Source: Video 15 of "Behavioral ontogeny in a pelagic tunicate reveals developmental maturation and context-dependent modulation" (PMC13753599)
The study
The authors film Oikopleura dioica larvae, juveniles and adults, track body points with DeepLabCut, and use unsupervised analysis and a hidden Markov model (HMM) to sort posture and movement into numbered states. Adults are filmed inside and outside the house, a secreted mucus filter-feeding structure around the animal.

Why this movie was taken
It is an example of one HMM state (S10) in a wild-derived adult (day 5, sex not determined) inside its house. Identification rests on file order; the neighbouring videos show other in-house states (S4, S11), so the state number is less sure than the in-house condition. Single monochrome view under infrared light (850 nm), no fluorescent marker; Synechococcus cyanobacteria were added to mark houses. The circular agarose arena is 10 mm wide and 3 mm deep. Recorded at 30 frames/s; playback speed and clip duration are not stated, and about half the frames in the file are duplicates. No clock or scale bar is visible in the frames supplied.

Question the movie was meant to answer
What do the body posture, tail movement and displacement of an in-house adult look like during this state?

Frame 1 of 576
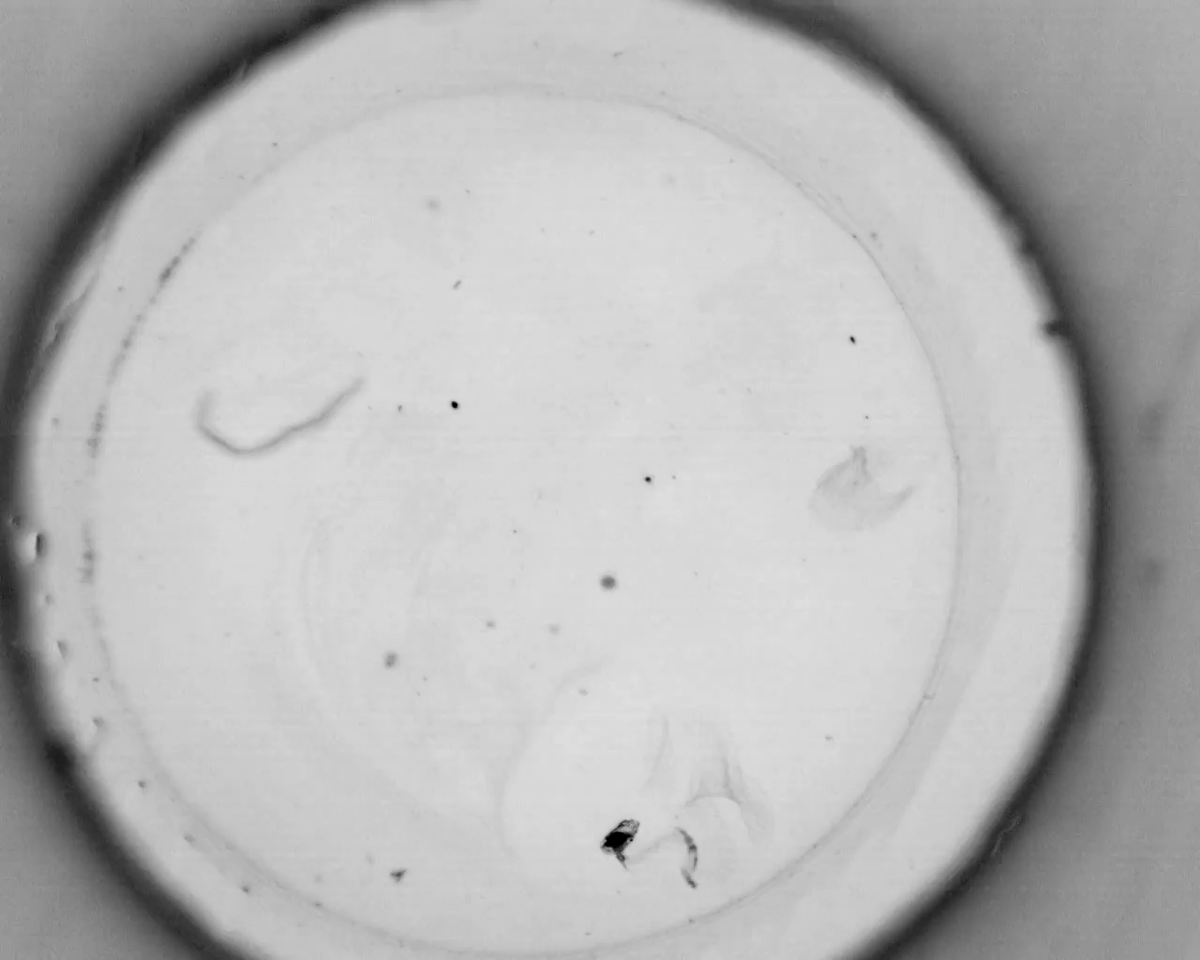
The subject is an adult Oikopleura dioica, a tunicate that keeps its larval body plan: a compact trunk holding gut, pharynx and gonad, and a long flat tail stiffened by a notochord and flanked by bands of muscle cells. The trunk epithelium secretes the house. In work elsewhere, tail waves inside it pump water through coarse inlet filters into a fine food-concentrating filter, from which the animal draws particles into its mouth; the outflow can also push the house along. Here the tail therefore serves as a feeding pump as well as a propeller, and the experiment asks which posture and beat define one in-house state.

In this frame the trunk is dense, probably because gut contents and gonad block the infrared light. The tail leaves it narrowly, arches away and bends back down, a strongly curved posture that fits a wave travelling along it. Its middle stretch is nearly transparent and its far part dark, probably because the ribbon twists and is seen more edge-on there. Faint curved membranes around and beside the animal are consistent with house walls and filters, supporting the in-house label. One still frame cannot show whether the tail is beating or held, nor whether the house is moving.

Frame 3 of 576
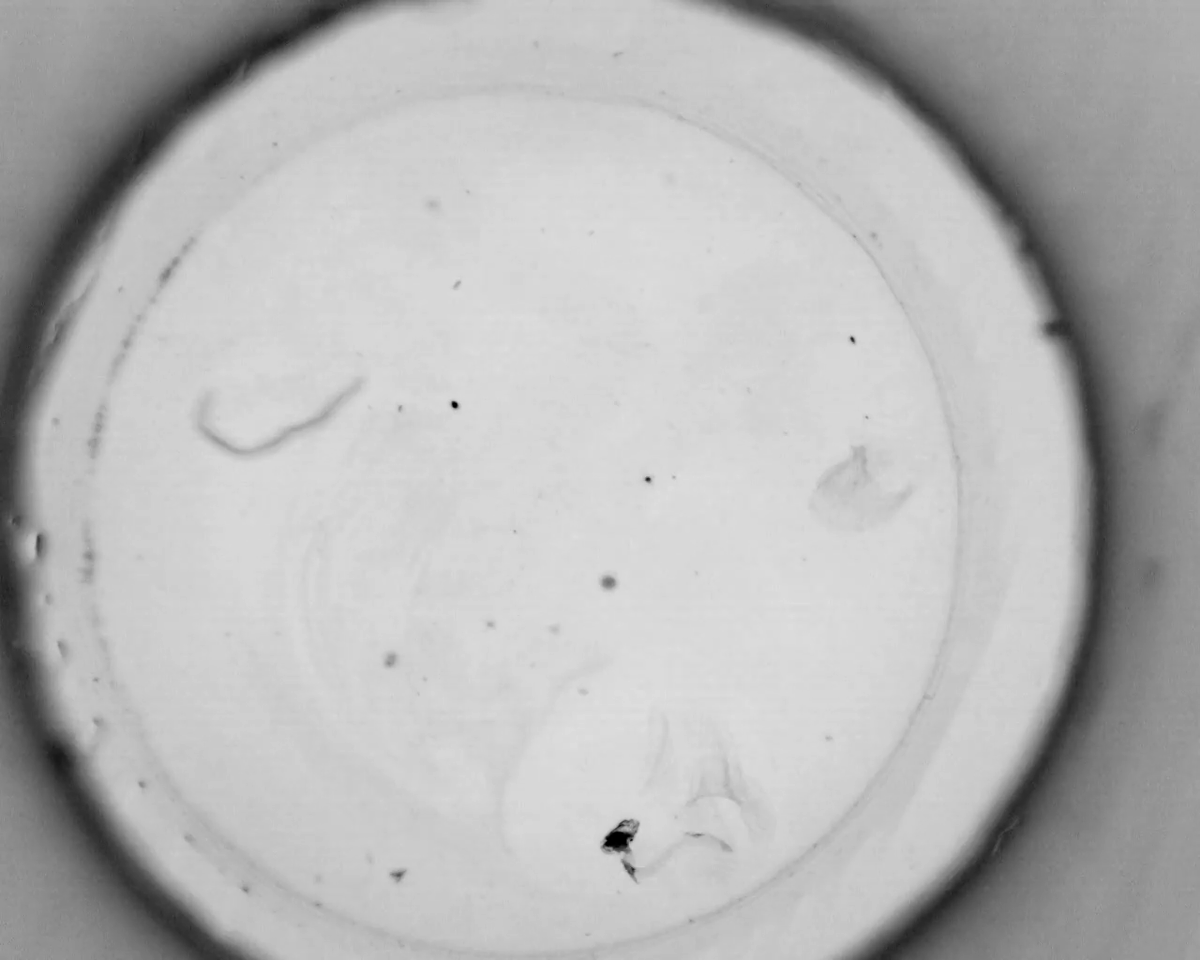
The tail is actively beating while the trunk stays put, which settles the question the first frame left open. Its far part, which hung down, swings outward until the tip points along the house membrane, passing through an intermediate position on the way. Meanwhile the bend near the base deepens and moves away from the trunk, and the next crest also shifts toward the tip. That fits a bending wave running from base to tip, probably driven by staggered contraction of the muscle bands on either side of the notochord under control of the tail nerve cord.

The dark stretch fades distally and strengthens near the base, so it depends on how the ribbon is turned rather than on fixed pigment, supporting the twisting explanation. The trunk and house membranes hardly move, so this part of the stroke does not visibly propel the house. It probably moves water through it, although no flow is visible. Less than a full cycle is seen, so rhythm and rate remain unknown.

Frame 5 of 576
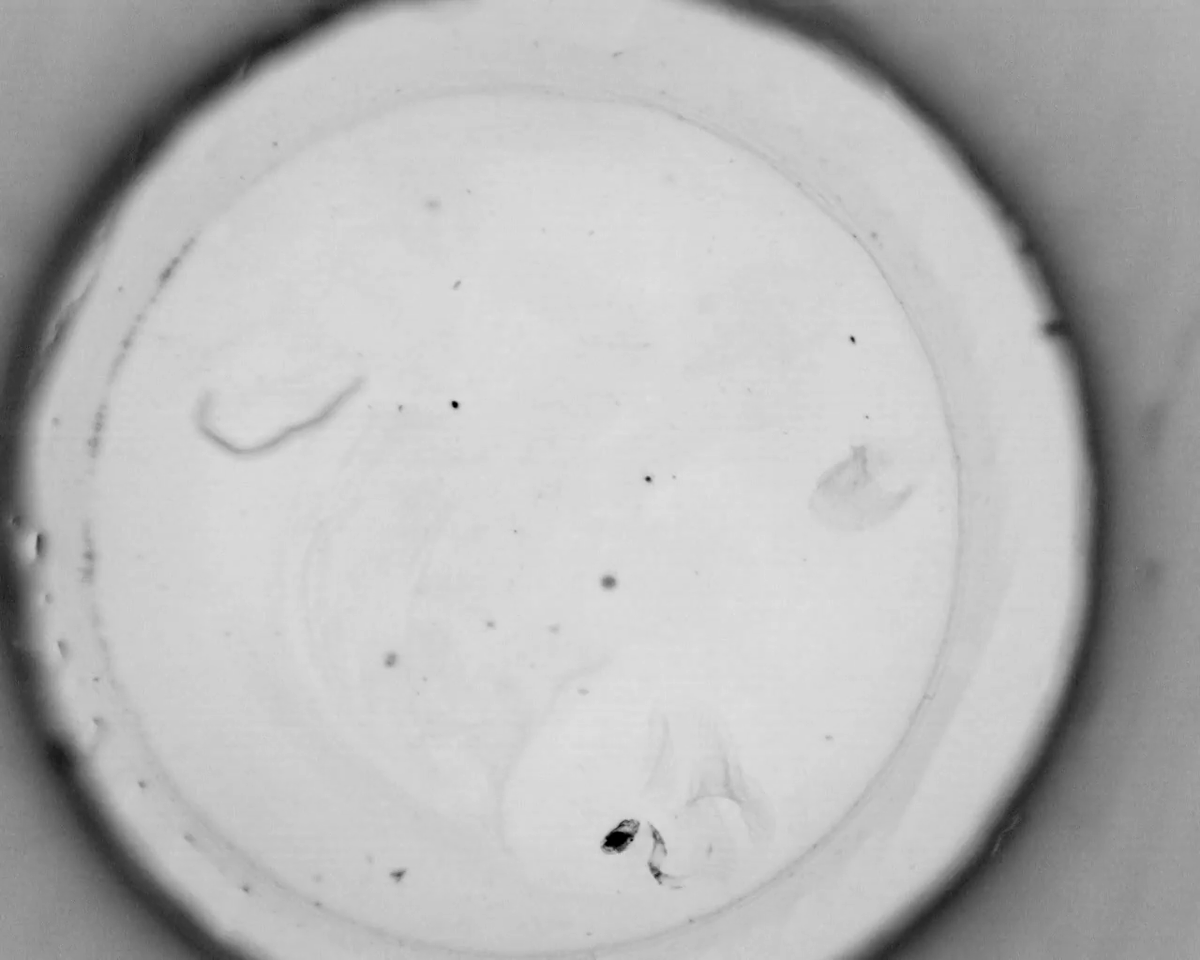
The tail starts the opposite half of its stroke at the base while the earlier bend is still travelling outward. The root, which ran from the trunk's lower edge, now swings up beside the trunk and bows away from it, making a new bend of opposite sense; the older trough lies farther out. This gives the near half an S-shape and strengthens the case for a base-to-tip wave, although sparse sampling of a fast beat could mislead. Probably the muscle band on one side of the notochord is contracting at the base as its partner relaxes, with the opposite pattern farther along.

The far half has nearly vanished and the root seems detached from the trunk, probably because those stretches lie face-on or out of focus, not because tissue is lost. Trunk and house membranes hold their position through the reversal, so the stroke bends the tail against a stable house, as expected of a feeding pump, though no flow is visible.

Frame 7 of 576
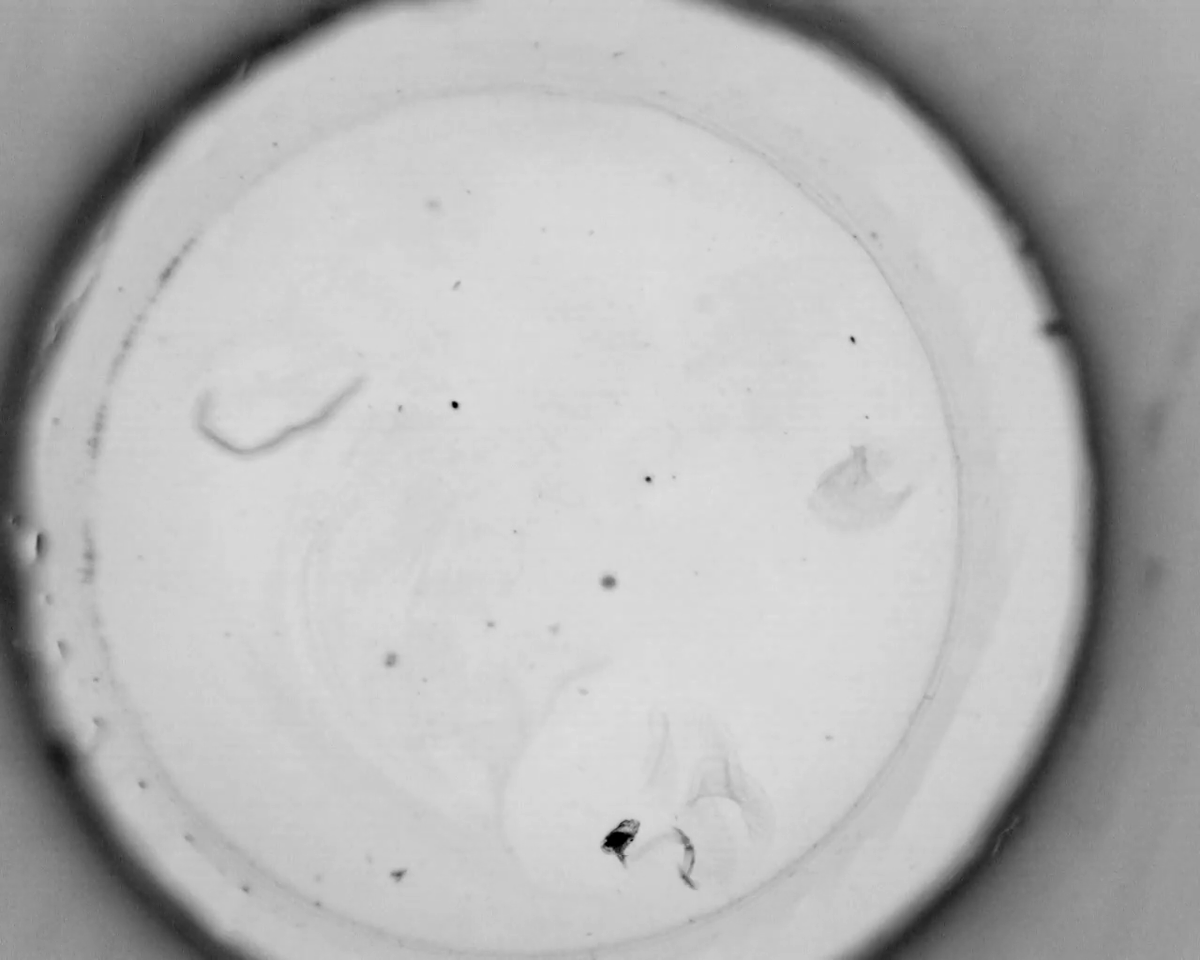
The tail completes its reversal and returns close to the posture of the first frame, the first sign that this state is a repeating beat. The root again leaves the trunk's lower edge and the near-transparent middle stretch arches up to a crest. The far part hangs down darkly. The bend that had bowed out beside the trunk now lies well along the tail, with a new opposite bend behind it at the root. That fits the outward-travelling wave, with muscle contraction probably switching sides at the base once per half-beat.

The faint ribbon now links root to far part, confirming that the apparent gap at the trunk was optical.

The tail takes about six file frames to come round, and each shows a different, intermediate posture, so the wave's direction is well sampled. If each frame is one exposure at 30 frames/s, that is about five beats per second; playback speed is not stated. In other work younger O. dioica pump at about 3, 6.5 and 11 beats per second at 5, 15 and 25 °C (PMC10688231), so the value is plausible. Trunk and house membranes remain in place, so the cycle gives no visible displacement, consistent with pumping.

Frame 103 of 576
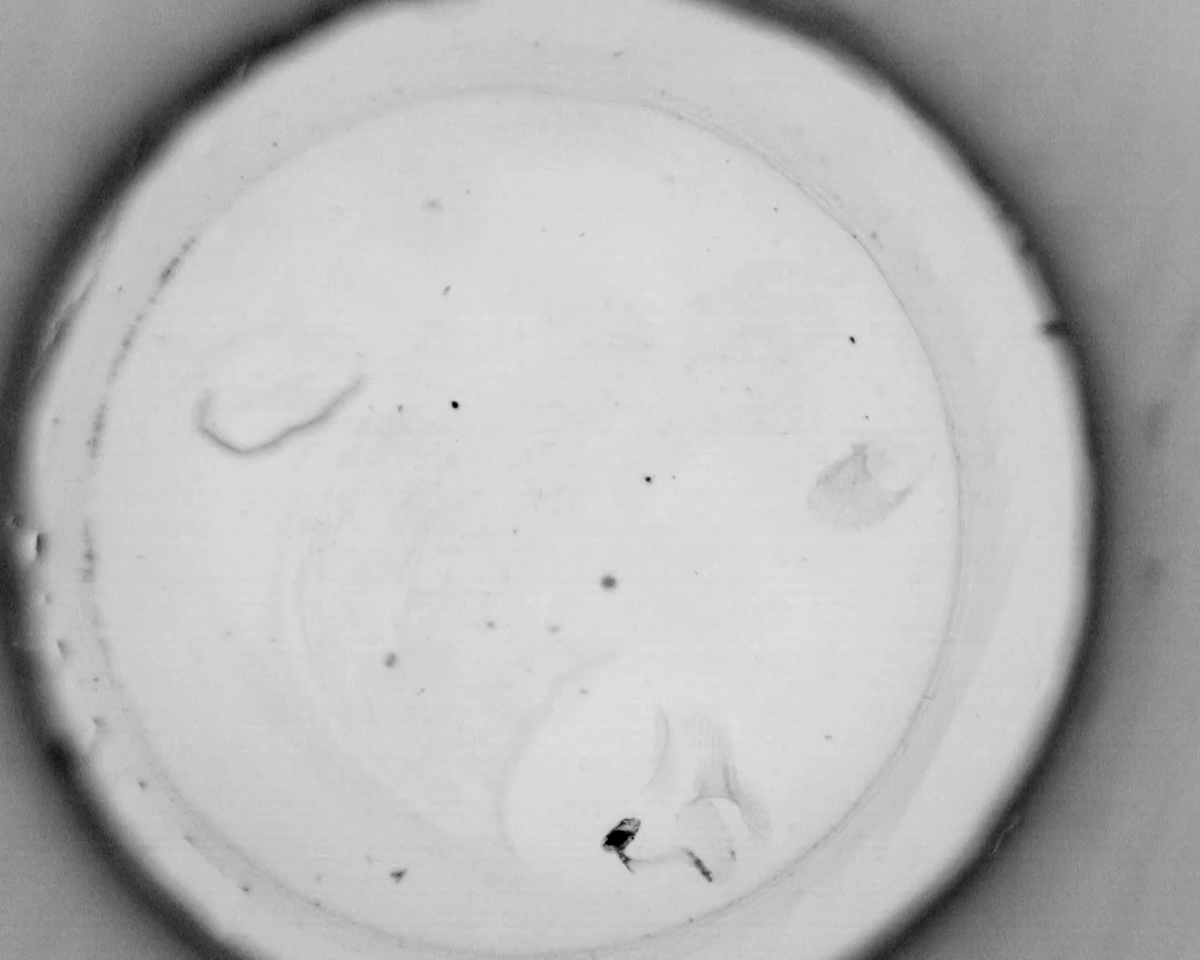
The animal is still pumping in place, but the present stroke is not an ordinary one. A new bend has fired early, about five frames after the last instead of six or seven. It crosses the near tail fast, then slows along the far part as the tip curls up toward the arched membrane. The trunk jolts by a few hundredths of its own length, and the ribbed folds beyond the tail sag toward it by about an eighth of a trunk length. A milder stroke of this kind came about 25 frames earlier.

The folds keep their position through ordinary beats and move with these strokes, so they are probably held taut by water the tail pumps in, and lose some tension when a stroke is disturbed. In other work the tail seals against pads on its chamber wall, and breaking that contact depressurises the house (PMC10688231). A brief loss of seal is my guess here; pressure and flow are not visible.

Between such strokes the tail keeps a regular base-to-tip wave, six to seven file frames per beat. A dark, probably edge-on stretch forms at the root and moves outward, so the twist travels with the bend.

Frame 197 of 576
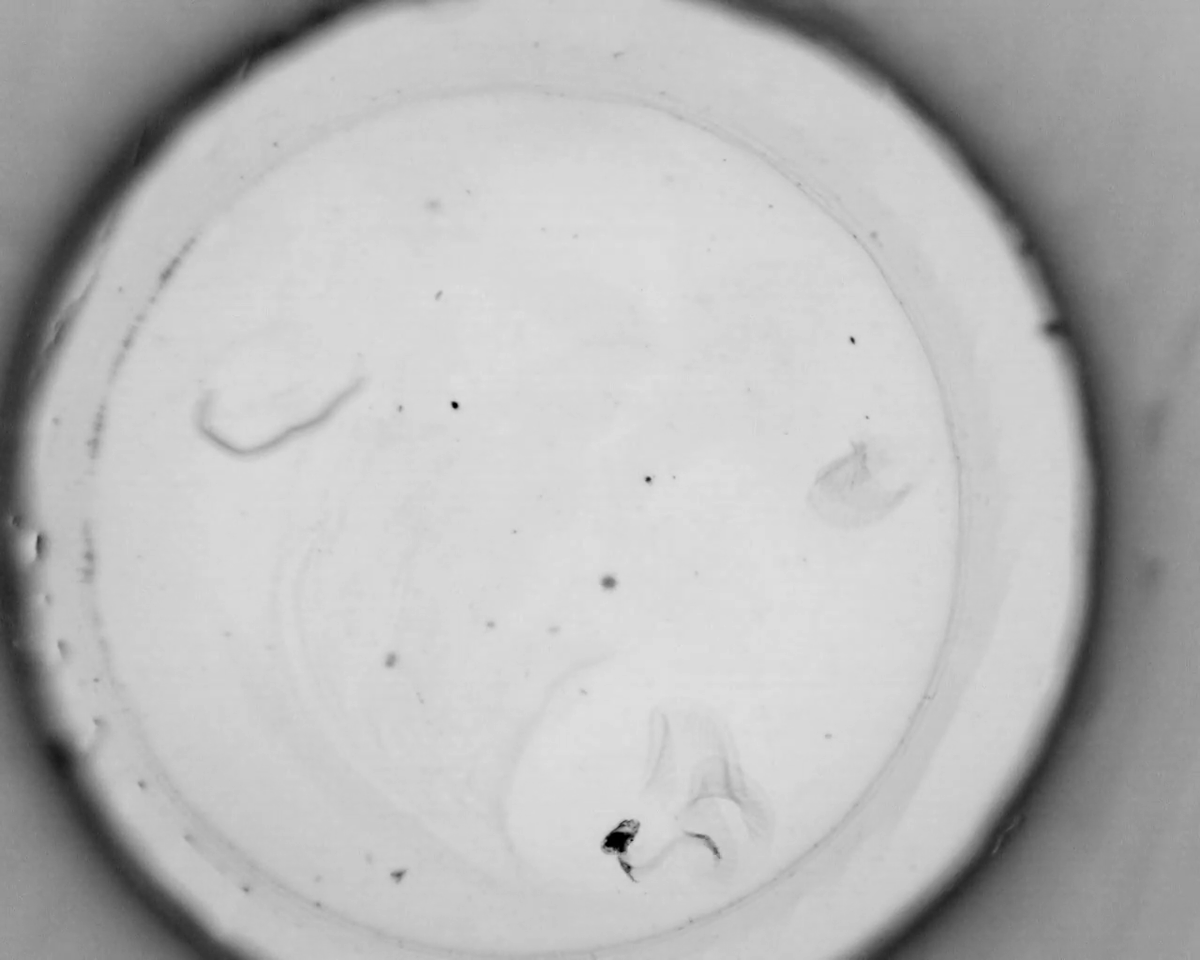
The animal pumps in place with a regular beat that is disturbed once in this stretch. The ribbed folds first recover over some dozen frames, then another early, stretched stroke near frame 137 jolts the trunk and makes them sag again, by about a sixth of a trunk length, before they tighten. The beat runs at about five frames just after each disturbance and lengthens to six or seven as the folds tighten. The tail may work against rising back-pressure as the house refills, though a neural rhythm could give the same pattern.

In the latest ordinary beats an edge-on stretch forms at the root, travels outward and rounds the distal crest, while a new one appears behind it. In the current frame both are present, with a face-on stretch between them, so the tail carries roughly a full wavelength. A new wave of contraction probably starts before the last leaves the tip, which should smooth the flow.

The folds are also somewhat darker than at the start. This gain builds gradually and is hardly altered by the beat; particles trapped on the food-concentrating filter are a likely cause, though thickening or tilt could look similar. Flow and feeding remain inferred.

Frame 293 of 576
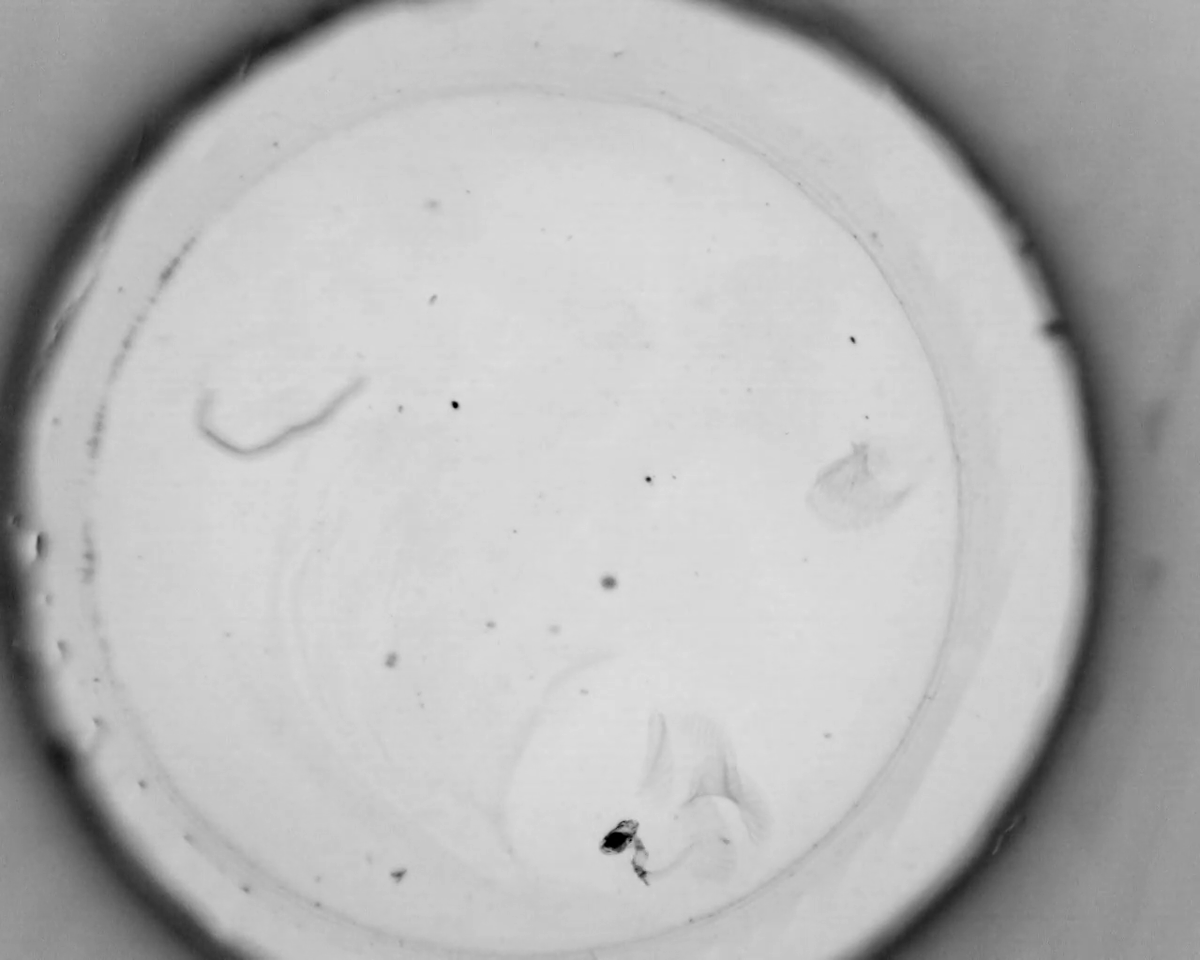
The animal interrupts its pumping: the tail arrests for about seven file frames (214–220) and the house partly slackens. An early, stretched stroke comes first. The next wave starts at the root but never travels out; the tail instead lies in one long shallow curve with its tip hooked up, almost motionless. The ribbed folds and the arched membrane sag toward it by up to about a fifth of a trunk length. Waves restart at once, with beats of only five to six frames, but the folds return only around frame 240, some overshooting first; the beat then slows to about seven.

In other work, O. dioica alternates pumping with tail arrests: the house depressurises and flow reverses, the filter fibres shorten, and re-inflation frees trapped particles to move toward the mouth (PMC10688231). The sagging and re-tightening seen here fit that cycle, which would make the arrest part of feeding and not fatigue; flow and particles are not visible.

Another early stroke near frame 283 produces similar sagging without an arrest, and the folds have nearly recovered now. The trunk shifts slightly at these events but does not measurably rock within ordinary beats. In the current frame a new bend occupies the root while a small dark remnant lies near the tip, supporting overlapping waves.

